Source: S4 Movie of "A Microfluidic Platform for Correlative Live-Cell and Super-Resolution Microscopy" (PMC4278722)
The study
The authors grow BS-C-1 cells (African green monkey kidney) in a PDMS microfluidic chip, film mitochondria live, then fix and immunostain the cells on the microscope stage with automated fluid delivery and image the same mitochondria by STORM. They compare the behaviour of individual mitochondria in the live videos with their size and Tom20 protein distribution in the STORM images.

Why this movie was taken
It is one of three short live clips, each an example of a mitochondrial motion category, and each matched to a tracked trajectory. The mitochondrion of interest is at the centre of the frame. Single panel, greyscale, widefield epifluorescence, 100x objective, 37°C, in growth medium, before fixation. Mitochondria are bright, labelled with MitoTracker orange. No drug treatment is described; whether this cell is wild type or the stable GFP-tubulin line is not stated. Live imaging was at 10 or 20 frames per second (which one is not stated for this clip); playback is sped up 8X. No clock or scale bar; the camera pixel is 0.157 µm in the sample, so the field is about 5.5 by 3.9 µm if the clip was not resized.

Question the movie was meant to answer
How does the central mitochondrion behave over the recording, in position and in shape?

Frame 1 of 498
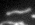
The subject is a single mitochondrion in a living BS-C-1 kidney epithelial cell, a double-membraned tubule that makes ATP. MitoTracker orange accumulates because the inner membrane is charged, so its signal here suggests that the organelle was energised when it took up the dye. In mammalian cells generally, kinesin-1 and dynein haul mitochondria along microtubules through Miro/TRAK adaptors, while actin, ER contacts and other tethers hold them in place. Fusion by mitofusins and OPA1, and fission by Drp1, reset their length. None of these proteins is labelled, so the clip can show only the outcome: whether this mitochondrion travels, jiggles in place or changes shape, before its Tom20 is mapped by STORM.

At the start the mitochondrion is one unbroken, gently S-curved tubule, roughly 4 µm long if the clip was not resized, with no visible branch or constriction. One end is slightly bulbous, perhaps a local swelling or a tip tilted out of the focal plane. The tubule lies apart from brighter neighbouring mitochondria, which are probably thicker, overlapping or more heavily loaded with dye. Its bends could follow a curved microtubule or reflect several attachment points; a single frame cannot tell which, nor whether it is moving. Blur also makes its true width unreadable.

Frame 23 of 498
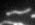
The mitochondrion is staying put, with only a slight flex along its shaft. Both ends hold within about 0.03 µm, while the middle sags by roughly 0.05 to 0.07 µm and slightly deepens the shallow bend, which stays at the same place along the tubule. That is less than half a camera pixel. The compact neighbour beside the free tip also shifts by about 0.05 µm, so shared cytoplasmic movement or stage drift could contribute, although the nearly steady ends beside a sinking middle argue against a simple shift of the whole field.

If no frames were dropped, the interval lasts about 1 to 2 s. In other mammalian cells, a mitochondrion on a sustained motor run often covers 0.5 µm or more in that time, so this one is probably paused, tethered or held by balanced motors. The tubule stays continuous, with no sign of fission or fusion. Fine bright specks along it flicker from frame to frame, so they are not evidence of constriction.

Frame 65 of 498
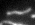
The mitochondrion remains in place and flexes instead of travelling. Its middle sags by a further 0.05 to 0.08 µm, mostly in the first half of the interval, and its free arm, opposite the bulbous end, then curves up slightly more steeply as the tip rises by only about 0.03 µm. The bulbous end also creeps toward the middle by about 0.07 µm while the free tip moves outward by 0.05 µm, so the tubule shuffles slightly along its own axis, tip first. All of these movements are smaller than half a camera pixel. The compact neighbour moves much less along that axis, so drift probably explains only part of them.

Over roughly 2 to 4 s, this fits a flexible tubule held at one or more points and buffeted by thermal and cytoskeletal forces. Brief motor pulls or a bending microtubule could also lift the arm; with neither labelled, the clip cannot separate them. The tubule stays continuous with no clear change in length, so nothing suggests fission or fusion.

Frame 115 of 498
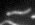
The mitochondrion is still confined, and its shaft relaxes toward a straighter shape without travelling. The S-bend persists until near the end of the interval, then the sag in the middle flattens while the bulbous end dips by about 0.1 µm. The free tip also ends slightly lower, but the small bright neighbour beside it shifts the same way, so part of this is probably drift or shared cytoplasmic movement. The middle moves the opposite way to both ends, which a shift of the whole field cannot produce.

The larger mitochondrion below arches more sharply late in the interval, and its far part sinks toward or beyond the field edge. Local forces are therefore probably bending each organelle differently, perhaps through motors, moving microtubules or cytoskeletal fluctuations, none of them labelled. Over about 2.5 to 5 s the central tubule shows no net run, lasting length change or break, so tethering or balanced pulling remains likely.

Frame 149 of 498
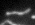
The mitochondrion stays held in place and bends back into its S-shape, undoing the partial straightening of the previous interval. Its middle sags again by about 0.1 µm, gradually and mainly in the first two-thirds of the interval. The bulbous end lifts by about 0.05 µm. Both ends also move by 0.05 to 0.09 µm in the direction of the bulbous end while the end-to-end distance is kept, so the tubule slides slightly along its own axis as it flexes. The compact neighbour sinks by about half as much as the middle and does not share the slide, so most of this belongs to the organelle, though it is still smaller than one camera pixel.

This reversal over roughly 2 to 3.5 s suggests a flexible tubule fluctuating around a loosely held shape. Thermal and cytoskeletal forces probably flex it between attachments, although short opposing motor pulls could look the same. The lower mitochondrion also keeps a sharp arch, so bending is not unique to this one. The dimmer stretches flanking the brighter middle keep their places along the tubule and do not deepen, so they do not suggest Drp1-type constriction.

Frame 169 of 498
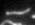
The mitochondrion stays held in place and relaxes again, losing most of the S-bend it had just regained. Its middle sag rises by less than 0.1 µm, mostly in the first half of the interval, while the crest nearer the bulbous end drops slightly. These opposite movements flatten the shaft into a smoother curve that drift alone cannot produce. Both ends stay nearly fixed and the end-to-end distance barely changes, so there is no run and no clear stretch.

A second straightening, over about 1 to 2 s, strengthens the idea of back-and-forth bending between held regions, though thermal forces and brief motor pulls remain indistinguishable. The lower mitochondrion's arch also rounds out, and its far part rises back into the field later on. The compact neighbour shifts slightly less than 0.1 µm up and away from the free tip, mainly late, so the organelles are not moving as one. The bulbous end keeps its width and brightness, and the tubule remains continuous.

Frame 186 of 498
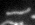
The mitochondrion stays held, but its curvature is redistributed: the middle flattens further while the free arm turns up more steeply near its tip. The shallow sag fades in the first half of the interval. The bulbous end creeps inward by about 0.05 µm and the free tip moves about 0.07 µm outward and up, so the tubule again shuffles slightly along its axis, this time tip first. The compact neighbour shifts the opposite way, so drift of the whole field cannot explain this. These sub-pixel changes over about 1 to 2 s show no run, and probably reflect flexing and slipping between held regions.

The bulbous end keeps its width and nearly its brightness, which favours a lasting feature of that end over a passing tilt. The lower mitochondrion changes more: its arch broadens and its far part shifts roughly 0.3 µm, rising further into the field. A dimmer gap appears beside that part, but the organelle runs off the edge, so folding or a focus change is as plausible as fission.

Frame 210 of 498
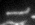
The mitochondrion stays in place while its free arm bends into a tight hook. The bend moves steadily about 0.5 µm further toward the tip, so the middle becomes nearly straight and only a short end segment turns up. The tip is drawn about 0.1 µm inward while the bulbous end and compact neighbour barely move, so this is the organelle's own bending. Its length along the curve is roughly unchanged, which fits bending without shortening.

Such a localised bend, building over about 1 to 2.5 s, suggests a force or attachment near the tip, perhaps a motor, a tether or a shifting microtubule, more than uniform thermal flexing.

The lower mitochondrion's far part grows progressively into a dim, tapered point reaching roughly 0.35 µm outward. Motor pulling could draw out such a tip, but part of the tubule swinging into view or focus is also possible. The dim gap noted before is partly filled, which weakens the case for fission there.

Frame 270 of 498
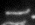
The mitochondrion stays held in place while its hooked tip first tightens slightly and then relaxes. Through the first half of the interval the hook persists and draws the tip about 0.07 µm further inward. The end segment then leans over, lowering the tip by about 0.15 µm, and a shallow sag returns to the middle. The bulbous end eases outward by about 0.07 µm while the compact neighbour barely moves, so this is mostly unbending, with little change in length along the curve. Release over a few seconds suggests that whatever bent the tip, perhaps a motor, tether or shifting microtubule, acted only transiently. Elastic recoil or an opposing pull could restore the shape.

The lower mitochondrion's tapered point extends about 0.4 µm further, then withdraws roughly 0.45 µm within the last 1 to 2 s, leaving a blunter end. This resembles the thin tubules that kinesin-1 (KIF5B) draws out of mitochondria and that retract again in other mammalian cells (PMC7478960), although tilting out of focus remains possible. Neither mitochondrion visibly divides or fuses.

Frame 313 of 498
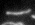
The mitochondrion is still held in place, and the remains of its hook open into a broad, shallow curve. The sharp turn near the tip softens within the first third of the interval, and the lowest part of the sag later moves about 0.4 µm back toward the bulbous end. A slight kink near the tip returns late, so the shape is still fluctuating, as expected if the earlier bending force has eased.

The tip also ends about 0.1 to 0.15 µm further out. Much of that comes at the end, when the bulbous end shifts the same way by slightly less. This could be a small slide along its axis, perhaps a brief motor pull or slack in a tether, but it is about one pixel and not a run.

The lower mitochondrion finishes withdrawing its point early, then keeps a rounded arch, which supports pull-and-release over lasting extension, though focus could contribute. The compact neighbour tilts and looks longer, so it is probably a short rod reorienting. No fission or fusion is visible.

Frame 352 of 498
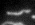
The mitochondrion is still held in place, but its free arm abruptly buckles into a new S-shape. For about half the interval it keeps the broad, shallow curve, and the small tip-first slide continues for another 0.05 µm or so at both ends before it stops. A small step then appears between the middle and the tip, and over the last 0.9 to 1.8 s this part of the shaft rises roughly 0.2 µm into a hump, more than half of that in the final 0.4 to 0.8 s. Both ends draw inward by less than 0.1 µm while length along the curve falls by only about 2%, so the organelle is folding, not shrinking.

The compact neighbour and lower mitochondrion change little, which makes drift unlikely. So fast and local a bend probably reflects a sideways pull at the hump, perhaps by a motor or shifting microtubule, or compression between held ends.

The segment beyond the hump looks thicker and brighter, perhaps from a hidden fold or tilt. The shaft remains continuous, with no evidence of fission.

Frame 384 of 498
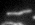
The mitochondrion stays held in place and releases its buckle, opening from a stepped S into a nearly straight tubule with one shallow bend. The thick, bright segment beyond the hump evens out early, but the step persists for about half the interval. The hump then sinks by roughly 0.1 µm, mostly over the last 0.7 to 1.5 s, and the tip ends about 0.15 µm further out. The bulbous end does not follow along the axis; it only dips by about 0.1 µm, so the organelle unfolds and does not travel.

Much of the tip's advance probably comes from slack taken up from the bend, perhaps with some tilt flattening into the focal plane, since true elongation is not clear. Elastic recoil after a sideways pull ends would explain this, as would an outward pull on the tip. The compact neighbour shifts outward by about 0.15 µm as well, but mostly before the tip does, so it points to nearby cytoplasmic or cytoskeletal movement more than to a shared drift of the field. The shaft remains continuous.

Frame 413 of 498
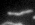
The mitochondrion makes a small slide along its own axis, tip first, while its middle bends again. The bulbous end and the free tip advance together, steadily and by about 0.15 µm each, and the sag in the middle deepens by roughly 0.06 µm. The end-to-end distance barely changes, so this is a shift more than a stretch. The compact neighbour and the lower mitochondrion shift by only a few hundredths of a micrometre, which argues against drift.

The slide extends a trend. Since the hook opened, and with the buckle and its release in between, both ends have crept about 0.35 µm in the same direction over some 6 to 12 s, about 0.03 to 0.06 µm per second. The bulbous end's hold therefore probably yields and is not a rigid anchor. Weak or intermittent motor pulls, or tension released by slipping tethers, could move the organelle this way, but it is far slower than typical motor runs in other mammalian cells. The central shaft remains continuous.

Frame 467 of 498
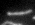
The mitochondrion stays held and smooths out its S-bend, and its small tip-first slide does not continue into a run. The step between middle and tip softens within the first 0.5 to 1 s, probably as elastic recoil once a local pull or compression eased. A broad, shallow curve then persists for most of the interval, and by the end the middle has risen by about 0.07 µm and the free arm has sunk by about 0.1 µm, while the end segment still turns up.

Both ends slip back by about 0.08 µm in the direction of the bulbous end, part of it early and part late, so the tubule gives up some of its recent advance. The compact neighbour does not move along that axis; it sinks by about 0.06 µm, as the free arm does, while the crest of the lower arch rises and sharpens. The organelles are therefore not drifting as one, and the backward slip is probably the mitochondrion's own, perhaps recoil of a stretched tether.

Over about 2.7 to 5.4 s, this again fits flexing between yielding attachments. The bulbous end brightens again after a dimmer spell, which tilt or focus could cause, and the tubule remains continuous.

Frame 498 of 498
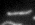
The mitochondrion ends the recording still held in place, with its bending concentrated again near the free tip. The middle rises by about 0.06 µm and stays nearly straight, while the outer shaft sinks by a similar amount, so a turn close to the tip sharpens within the first half of the interval and then holds. Both ends slip back by less than 0.05 µm and the neighbours barely move, so drift cannot explain it. The shape resembles a weaker version of the earlier hook, which suggests that a hold or recurring force near the tip favours bending there.

The brighter stretch just past mid-length is not new: it has kept the same place along the tubule, between dimmer stretches, through every bend so far. It is therefore probably a stable local feature, such as a slightly thicker segment or denser inner membrane, and the shaft remains continuous.

Over the whole 25 to 50 s, the mitochondrion flexes, hooks, buckles, recovers and creeps a few tenths of a micrometre back and forth along its axis, without a sustained run, lasting length change, fission or fusion. Yielding tethers combined with intermittent cytoskeletal forces are the likeliest explanation, though balanced motors could produce the same confinement.

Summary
Mitochondria in mammalian cells are generally pulled along microtubules by kinesin and dynein and held by actin, ER contacts and other tethers. In frog melanophores, microtubules pass their jitter to mitochondria while F-actin restrains them (PMC10008531). Here only MitoTracker orange is visible, so such forces are inferred. The central mitochondrion, an unbroken tubule about 4 µm long, stays confined for the whole 25 to 50 s (20 or 10 frames per second, if the clip keeps every acquired frame) while its shaft keeps bending.

For the first 8 to 17 s it alternates between S-bends and straighter shapes. By 10 to 21 s its free tip forms a tight hook, which opens over the next 5 to 10 s. Near 18 to 35 s the free arm abruptly buckles, then largely unfolds by 19 to 38 s. From the opening of the hook until about 21 to 41 s, the whole tubule also creeps roughly 0.35 µm along its axis, tip first, then slips back by about 0.1 µm. A weaker bend returns near the tip at the end.

Yielding tethers plus intermittent cytoskeletal forces probably explain this, although balanced motors could too.

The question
The mitochondrion stays near its starting place but holds neither a rigid shape nor a fixed anchor: it wiggles, hooks, buckles, recovers and shuffles along its axis without sustained transport. Between frames 1 and 498, the bulbous end moves about 0.1 µm and the free tip about 0.25 µm, but each end ranges over 0.35 to 0.45 µm along the axis, mostly in step with the other. The compact neighbour ends about 0.4 µm away in a similar direction. Its outward shift comes mainly as one step during the buckle's release, when the bulbous end stays still, so drift does not explain the creep; a slow sideways shift of both may be shared. The central mitochondrion's centre strays at most about 0.27 µm, compared with about 0.12 µm for the paper's static example and over 4 µm for its dynamic-fast one. Length along the curve shows no clear lasting change, and no fission or fusion is visible.

The movie answers the question clearly for overall position and shape, as frames 1, 149, 210, 352, 384, 413 and 498 show. It answers only partly for sub-pixel movement, true width and tilt. Absolute speeds depend on the unstated frame rate, and the cause is not revealed.

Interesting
1. The free tip bends sharply around frames 210 to 240 and more weakly at 498, while the bulbous end keeps its orientation. A tether, motor or microtubule crossing near the tip could focus force there. Confidence is moderate for the bending, low for the cause. Two-colour imaging with microtubules or ER, then brief nocodazole, would test this.

2. The lower mitochondrion extends a tapered point by about 0.7 µm between frames 186 and 250, then withdraws it by about 280. This could be a thin tubule pulled by a motor and released, as KIF5B does in other mammalian cells (PMC7478960). Confidence is low to moderate, because tilt or focus could mimic it. Fast volumetric imaging, with and without kinesin-1 depletion, would help.

3. A brighter stretch keeps its place just past mid-length, about 2.2 µm from the bulbous end, with dimmer stretches on both sides, throughout the recording and through every bend. It could mark local thickening or denser inner membrane; its dim flanks do not deepen, so a developing constriction is less likely. Confidence is high that the pattern is stable, low for its cause. A matrix marker and the matched Tom20 STORM image could distinguish these.

